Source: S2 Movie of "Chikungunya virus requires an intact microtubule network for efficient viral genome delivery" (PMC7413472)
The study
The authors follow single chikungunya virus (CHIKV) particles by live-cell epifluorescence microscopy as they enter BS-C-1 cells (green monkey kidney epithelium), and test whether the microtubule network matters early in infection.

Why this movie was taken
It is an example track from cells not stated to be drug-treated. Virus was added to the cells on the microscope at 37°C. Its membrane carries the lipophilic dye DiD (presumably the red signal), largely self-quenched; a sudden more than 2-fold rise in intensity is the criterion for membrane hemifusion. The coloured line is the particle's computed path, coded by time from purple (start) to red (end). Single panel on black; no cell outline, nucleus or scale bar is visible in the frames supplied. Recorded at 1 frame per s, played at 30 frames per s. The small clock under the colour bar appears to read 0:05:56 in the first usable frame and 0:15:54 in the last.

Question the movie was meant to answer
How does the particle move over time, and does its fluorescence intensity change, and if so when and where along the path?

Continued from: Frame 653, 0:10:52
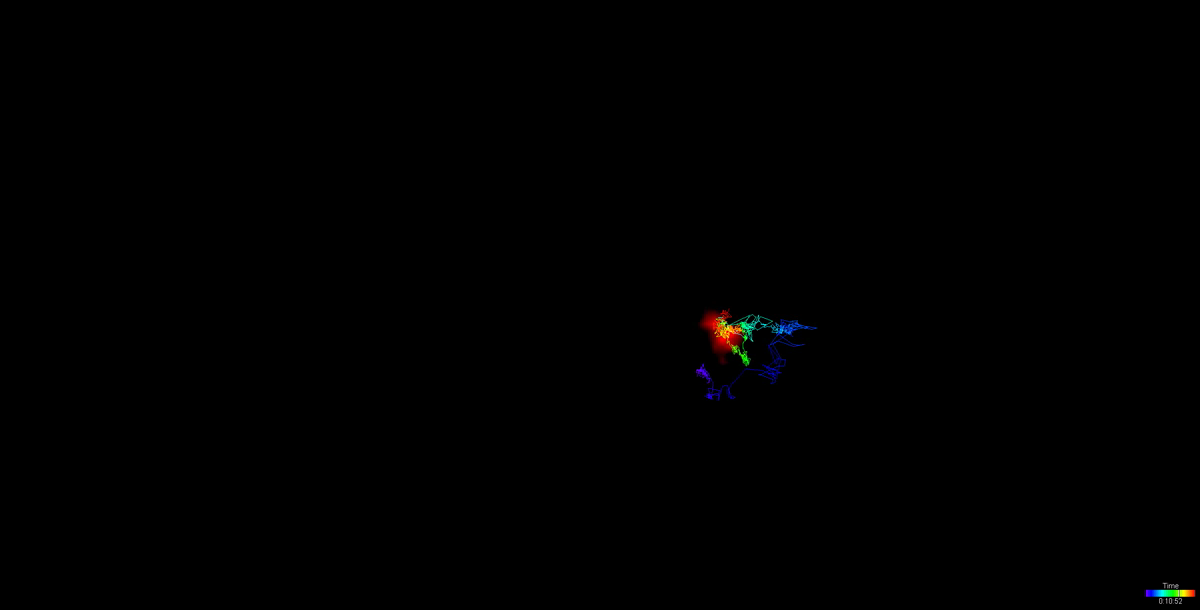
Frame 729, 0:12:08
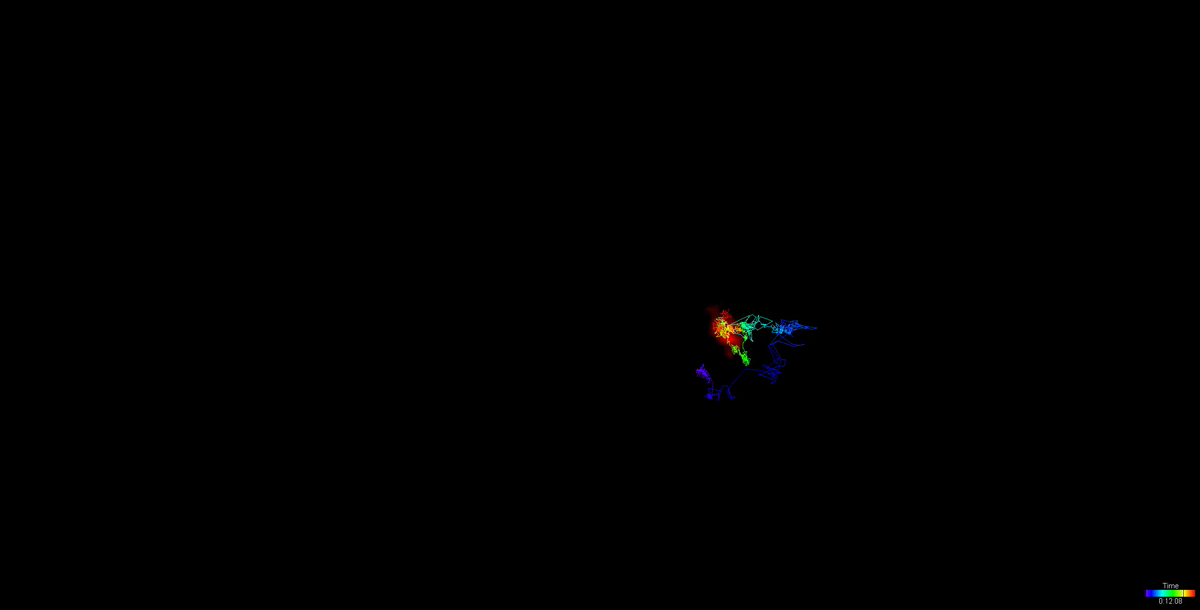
The virus, or the endosome carrying it, stays confined around its final cluster throughout these 76 s, as the path's time code also indicates. DiD shifts toward the path's end by 0:11:16, has a compact bright spot just beyond it at 0:11:30, spreads back along the cluster by 0:11:44, and lies mainly on the side facing the earlier confined region at 0:12:08. With so little net travel, a tethered compartment or short opposing motor steps fits better than a long microtubule run.

DiD fluctuates but stays clearly visible in every frame, at roughly half of its level during the first five minutes. Steady visibility at that level is what a still largely quenched particle near focus should give, and it needs no released dye. No lasting step upward occurs, so hemifusion has not been seen.

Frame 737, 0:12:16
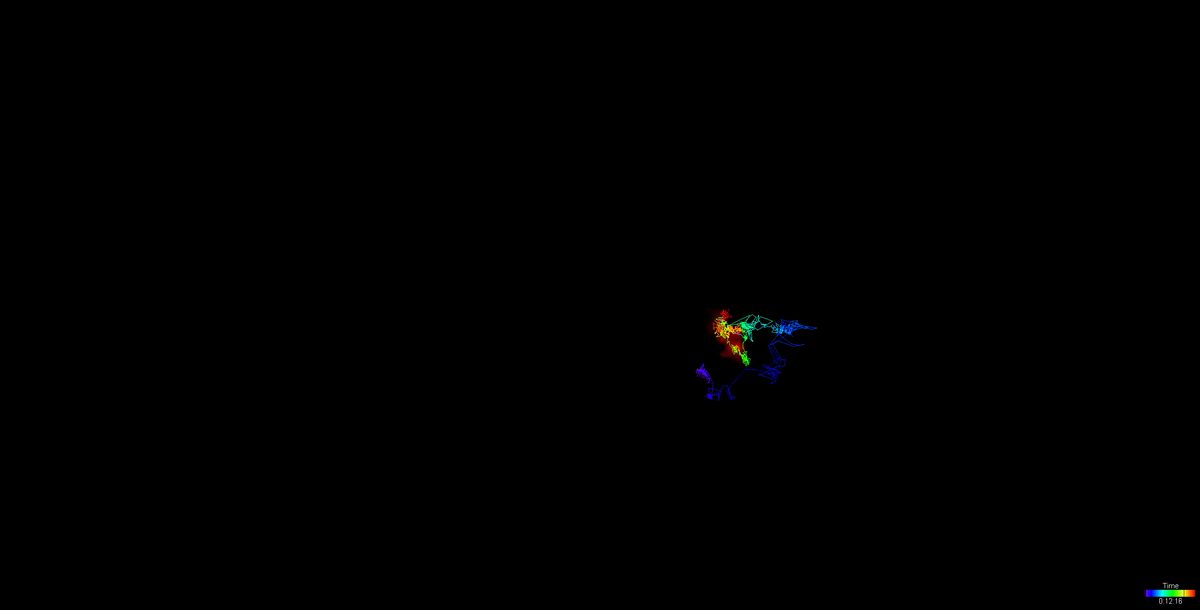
The virus, or the endosome carrying it, probably stays at its final cluster while its DiD signal drops out once more. DiD is still fairly bright at 0:12:12, is almost entirely missing at 0:12:14, and is partly back at 0:12:16 as a weak part at the cluster's outer side and a stronger part along the stretch leading back to the earlier confined region.

The loss is too quick and too complete for bleaching or dilution, and matches the one-frame losses at 0:05:56, 0:06:44 and 0:07:22, so focus, illumination or recording is the likely cause. The two parts at 0:12:16 are the two ends of the body's usual elongated outline, seen while it is still dim, and give no sign of an endosome dividing. Nothing here reports lipid mixing or microtubule transport.

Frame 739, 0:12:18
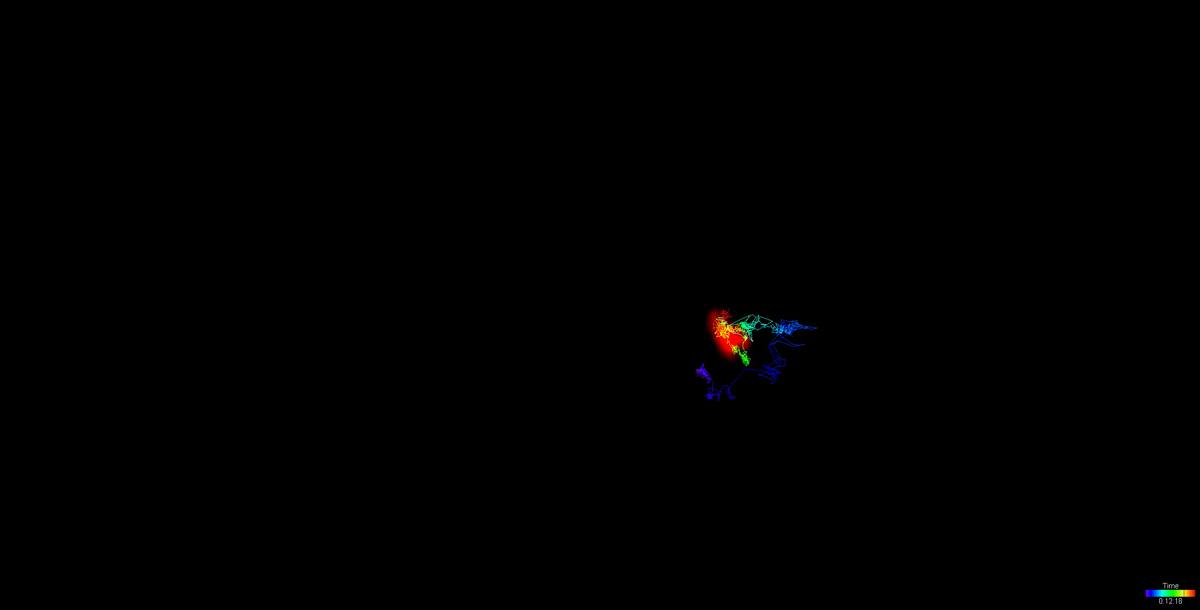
The virus, or the endosome carrying it, probably did not move or fuse in these 2 s; its DiD has finished coming back after the dropout at 0:12:14. DiD jumps from weak parts to one broad, intense body, strongest beside the final cluster on the side facing the earlier confined region, roughly where it lay at 0:12:08.

The rise is well over 2-fold and fast enough for dequenching after E1-driven hemifusion. However, it starts from a momentary loss and ends at a brightness this particle has shown before at this cluster, so it reports recovered signal and not released dye. The whole elongated outline brightens together, which fits one blurred particle. No transport is shown.

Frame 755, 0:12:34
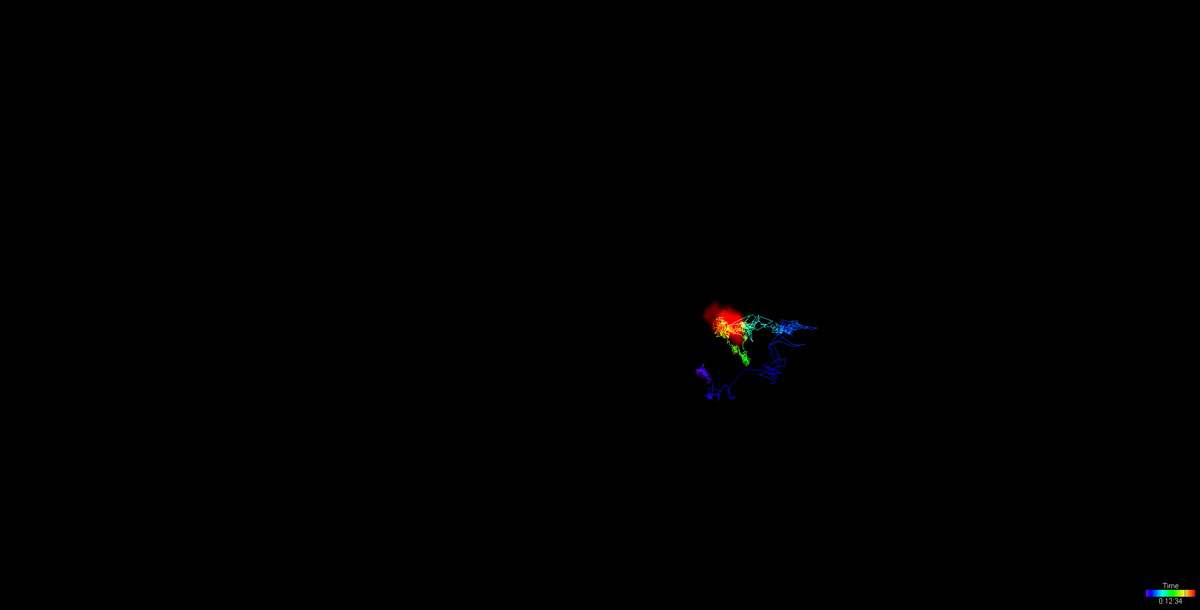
The virus, or the endosome carrying it, stays held at its final cluster, moving only locally across it. The DiD core lies on the side facing the earlier confined region until 0:12:28; by 0:12:32 most lies on the path-end side with a small bright part left behind, and by 0:12:34 the core is on the path-end side. The centre shifts by less than the width of the body. A short motor-driven step, or swinging on a tether, would fit, and so small a shift does not show microtubule transport.

DiD stays at a steady level for these 16 s, still below that of the first five minutes. With no sustained rise, there is no sign of lipid mixing, and the particle is probably still largely quenched. The dimmer lobe on the cluster's outer side keeps the orientation it has had all along and does not suggest a second source.

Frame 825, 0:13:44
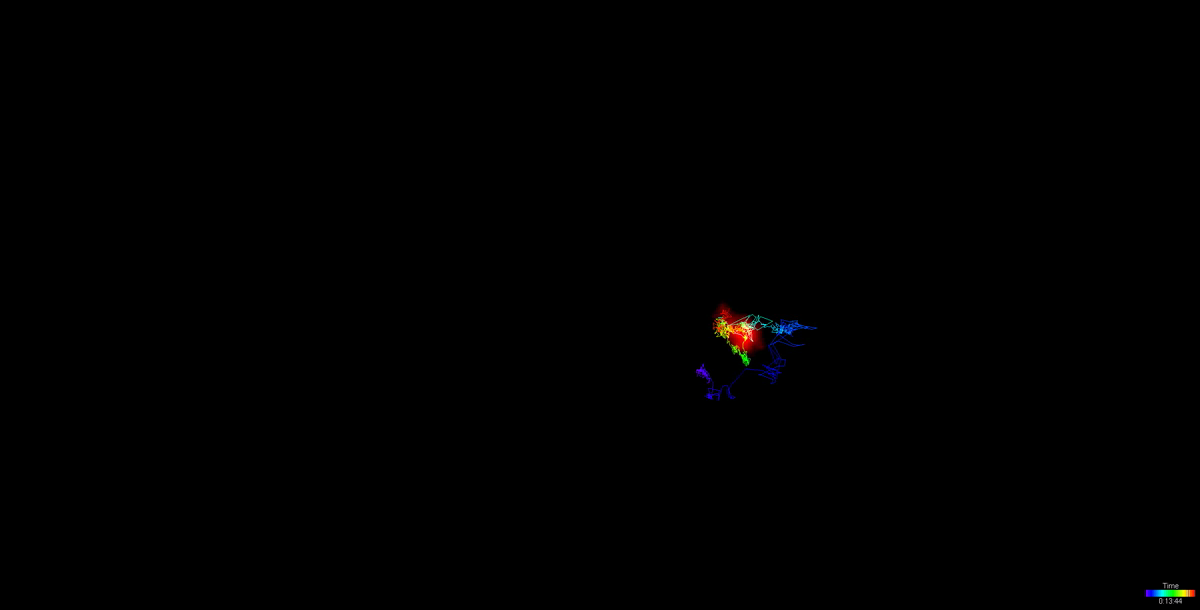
The virus, or the endosome carrying it, stays near its final cluster, but drifts slowly back toward the middle cluster it passed earlier. The DiD core lies on the path-end side at 0:12:34, spreads over both sides by 0:12:56, then concentrates on the side facing the earlier confined region. By 0:13:44 it lies between the final and middle clusters, and the path's time code makes the same shift. This gradual, interrupted movement looks more like local drift on a tether than a clean microtubule run, although a slow or stop-start motor-driven return remains possible. The weaker lobe moves along with the core, so it belongs to the same particle or compartment.

DiD fluctuates but is visible at every moment over these 70 s, at about half its level during the first five minutes. It shows no lasting step upward, so hemifusion has not been seen, and steady visibility at this level fits a particle whose dye is still largely quenched.

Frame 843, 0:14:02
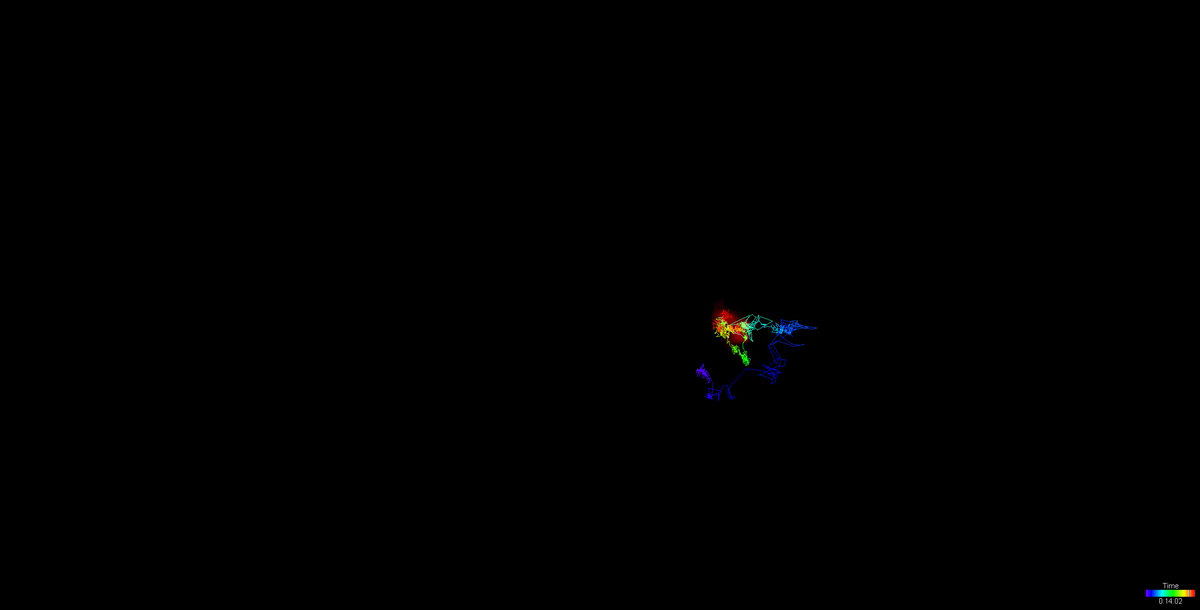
The virus, or the endosome carrying it, stalls between the final and middle clusters, where the time code also roughly places it, so the drift does not continue as a return run. DiD keeps a main body there throughout these 18 s and its centre moves very little. A tethered endosome, or one whose opposing motors are balanced, would behave this way.

DiD dims about twofold from about 0:13:56 to 0:14:02, and the main body and the lobe on its outer side dim together, leaving two weak parts. Fading together is what one blurred particle should do as it leaves focus, and the lobe lies in the direction it has always had, so two dyed bodies are not needed. The change is small and downward, so nothing here reports lipid mixing.

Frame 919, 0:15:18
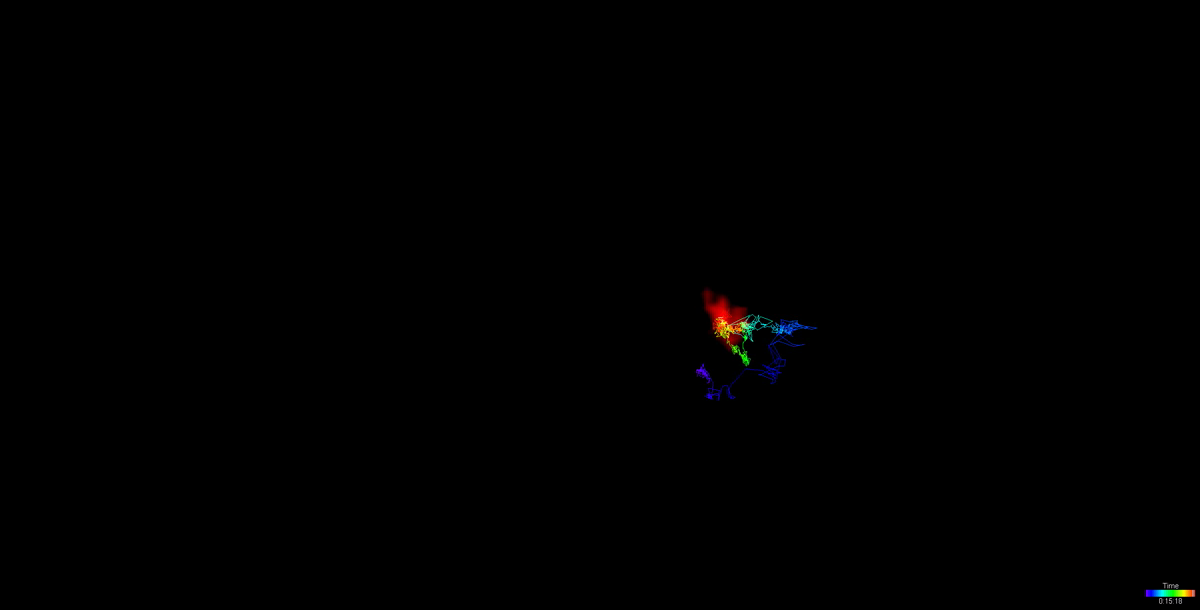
The virus, or the endosome carrying it, leaves the space between the clusters and returns to the far side of its final cluster, where the path ends. DiD spans both sides of this cluster at 0:14:16, lies along its outer side by 0:14:28, and by 0:15:18 has its core at the path's last stretch, as the time code predicts. The shift is short and interrupted, so it fits local movement on a tether or brief motor steps better than a sustained microtubule run.

DiD fades almost to nothing at 0:14:38 to 0:14:40 and is back to its former level by about 0:14:50, a slower dip than the one-frame dropouts, which passage through focus would explain. From 0:15:10 it rises roughly twofold and at 0:15:18 is again about as bright as in the first five minutes. That rise only regains an old level, so refocusing remains likelier than dequenching. The glow reaching beyond the computed path is the same outward lobe seen before, brighter because the whole body is brighter.

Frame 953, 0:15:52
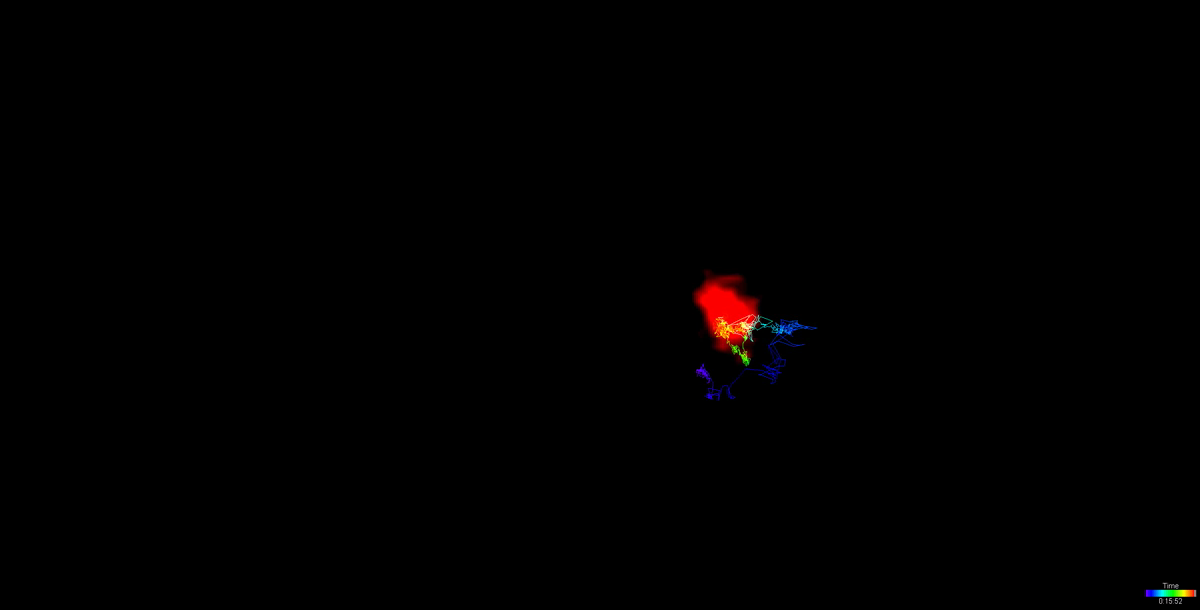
The virus, or the endosome carrying it, stays held at the end of its path, beside the final cluster, with no sustained run. Its DiD body is centred slightly beyond the path's last stretch, by less than the body's own width, so it is still the tracked particle.

DiD holds about the level of the first five minutes until 0:15:46, then rises from 0:15:48 and by 0:15:52 is nearly fourfold brighter than at 0:15:44. Unlike the earlier recoveries, this starts from full brightness and builds over several frames, so it is the first rise that could be E1 starting to release DiD into the endosomal membrane. The glow widening on several sides is what a brighter point source does, and does not mean dye or virus has travelled. The flashes at 0:04:36 and 0:05:54 were slightly brighter still and gone within a frame, so refocusing or an illumination change cannot be excluded, and microtubule carriage remains unproven.

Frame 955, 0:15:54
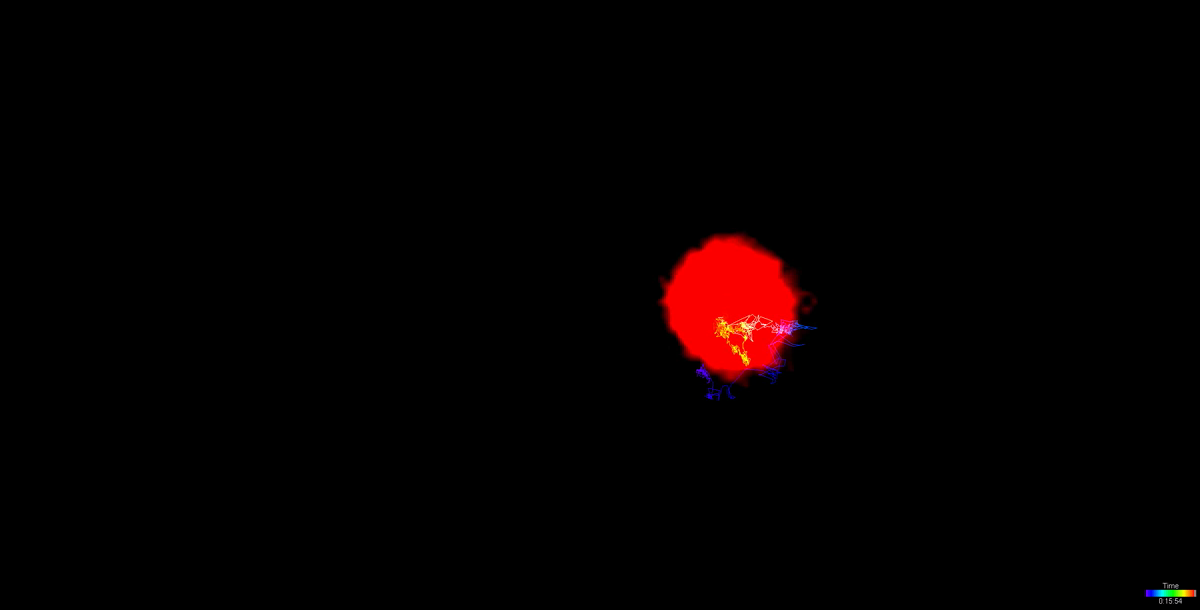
The virus has probably just hemifused at the end of its path, as acid-triggered E1 merged its outer leaflet with the endosomal membrane and released DiD from self-quenching. Within 2 s, DiD swells from a body beside the final cluster into a round, saturated disc about 2.6 times as wide. Its total rises at least sixfold over 0:15:52 and about thirtyfold over the preceding minute, and saturation makes both of these minimum values.

The whole disc lies inside the image, centred within a few pixels of the body seen 2 s earlier, so the tracked particle brightened in place. A brighter point source looks wider, so the disc's reach across earlier parts of the path need not mean that dye or virus travelled there. The flash at 0:05:54 was five times weaker, ragged and gone in one frame. The study's other three tracks also end in such a disc; in the untreated one it holds for the last 11 s.

Hemifusion would then follow bursts of early movement and more than five minutes of late confinement, though microtubule carriage remains unproven. With no later frame here, refocusing or another bright particle cannot be excluded.

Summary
A chikungunya virus enters a kidney epithelial cell and, from other work, is mostly taken up by clathrin-coated vesicles (PMC4517121), although in one human kidney line infection did not need clathrin heavy chain (PMC2900206). Endosome acid then makes E1 merge the viral and endosomal membranes, diluting DiD and relieving its quenching. Here the particle, visible from the start as a dim DiD spot that follows the computed path, stays confined for about a minute. It then moves in bursts, two of them lasting about 4 s, at 0:01:42 and 0:02:08, to a far cluster. It stays there until nearly 0:05:00 and drifts back to a middle cluster. Apart from an excursion at 0:06:10 to 0:06:30 it lingers there until about 0:08:12, reaches the next confined region by 0:08:34 and the final cluster by about 0:10:26. It then mostly stays there, apart from a drift back toward the middle cluster around 0:13:44.

DiD stays near or below its early level for most of the movie. It dims to about a quarter from 0:07:22 to about 0:10:30, regains about half, and is back to full brightness only at about 0:15:18. One-frame dropouts, and flashes at 0:04:36 and 0:05:54, are too brief to be dye mixing. From 0:15:48 DiD climbs, and at 0:15:54 it swells into a saturated round disc centred on the particle, most likely as hemifusion. The disc's width is probably glare from a bright point, not dye spread through the cell.

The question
The movie largely answers. The particle moves in short bursts between confined regions, goes out and comes back, and is held near one site for the last five minutes or so. It makes no long straight run like the one in the study's movie of fast-directed movement. Bursts and pauses would fit motor-driven carriage and tethering, but microtubules and endosomes are unlabelled, and a nocodazole-treated track in the same study also wanders with abrupt shifts.

Intensity changes decisively only at the end, beside the path's last stretch. DiD rises nearly fourfold between 0:15:44 and 0:15:52, then at least sixfold more by 0:15:54, about thirtyfold over the preceding minute, well past the 2-fold criterion. Saturation makes these minimum values. No later frame tests whether the rise lasts, but the other three tracks end in the same way, and in the untreated one the brightening holds for the last 11 s. The earlier rises at 0:06:48, 0:08:48, 0:10:52 and 0:12:18 only recover brightness already seen. The flash at 0:05:54 was five times weaker than the final disc and lasted one frame.

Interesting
1. The virus's carrier stays confined for more than 5 min before the brightening, and both nocodazole-treated tracks also end in a DiD jump. Microtubule transport may therefore help bring the virus to a site without being needed for lipid mixing itself. In other work nocodazole lowered chikungunya infection of human kidney cells, and acid treatment did not rescue it, pointing to at least one step after fusion (PMC2900206). Low to moderate confidence, from four tracks. Labelled tubulin, Rab5 and Rab7 could be imaged with the virus, with and without nocodazole.

2. The probable hemifusion comes nearly 16 min into the track. In other work about 40% of chikungunya particles fused within 10 s of reaching an endosome, and over 95% did so from early endosomes (PMC4517121). The long delay here may thus lie in uptake or delivery, and some of the confinement could precede entry into an acidic endosome. Low confidence, because one track cannot show what is typical and its start may not mark binding. A pH-sensitive dye on the virus would time acid exposure, across many particles.

3. The DiD body keeps the same elongated, two-lobed outline, pointing the same way, at every site the particle visits, and separate patches rarely survive 2 s. One dim, blurred particle explains this better than neighbouring viruses, while the long dimming suggests that it moves in depth. Moderate confidence; a second particle in the same compartment would also travel along. Fast three-dimensional imaging of sparse, two-dye virus, with raw intensities, would separate these.

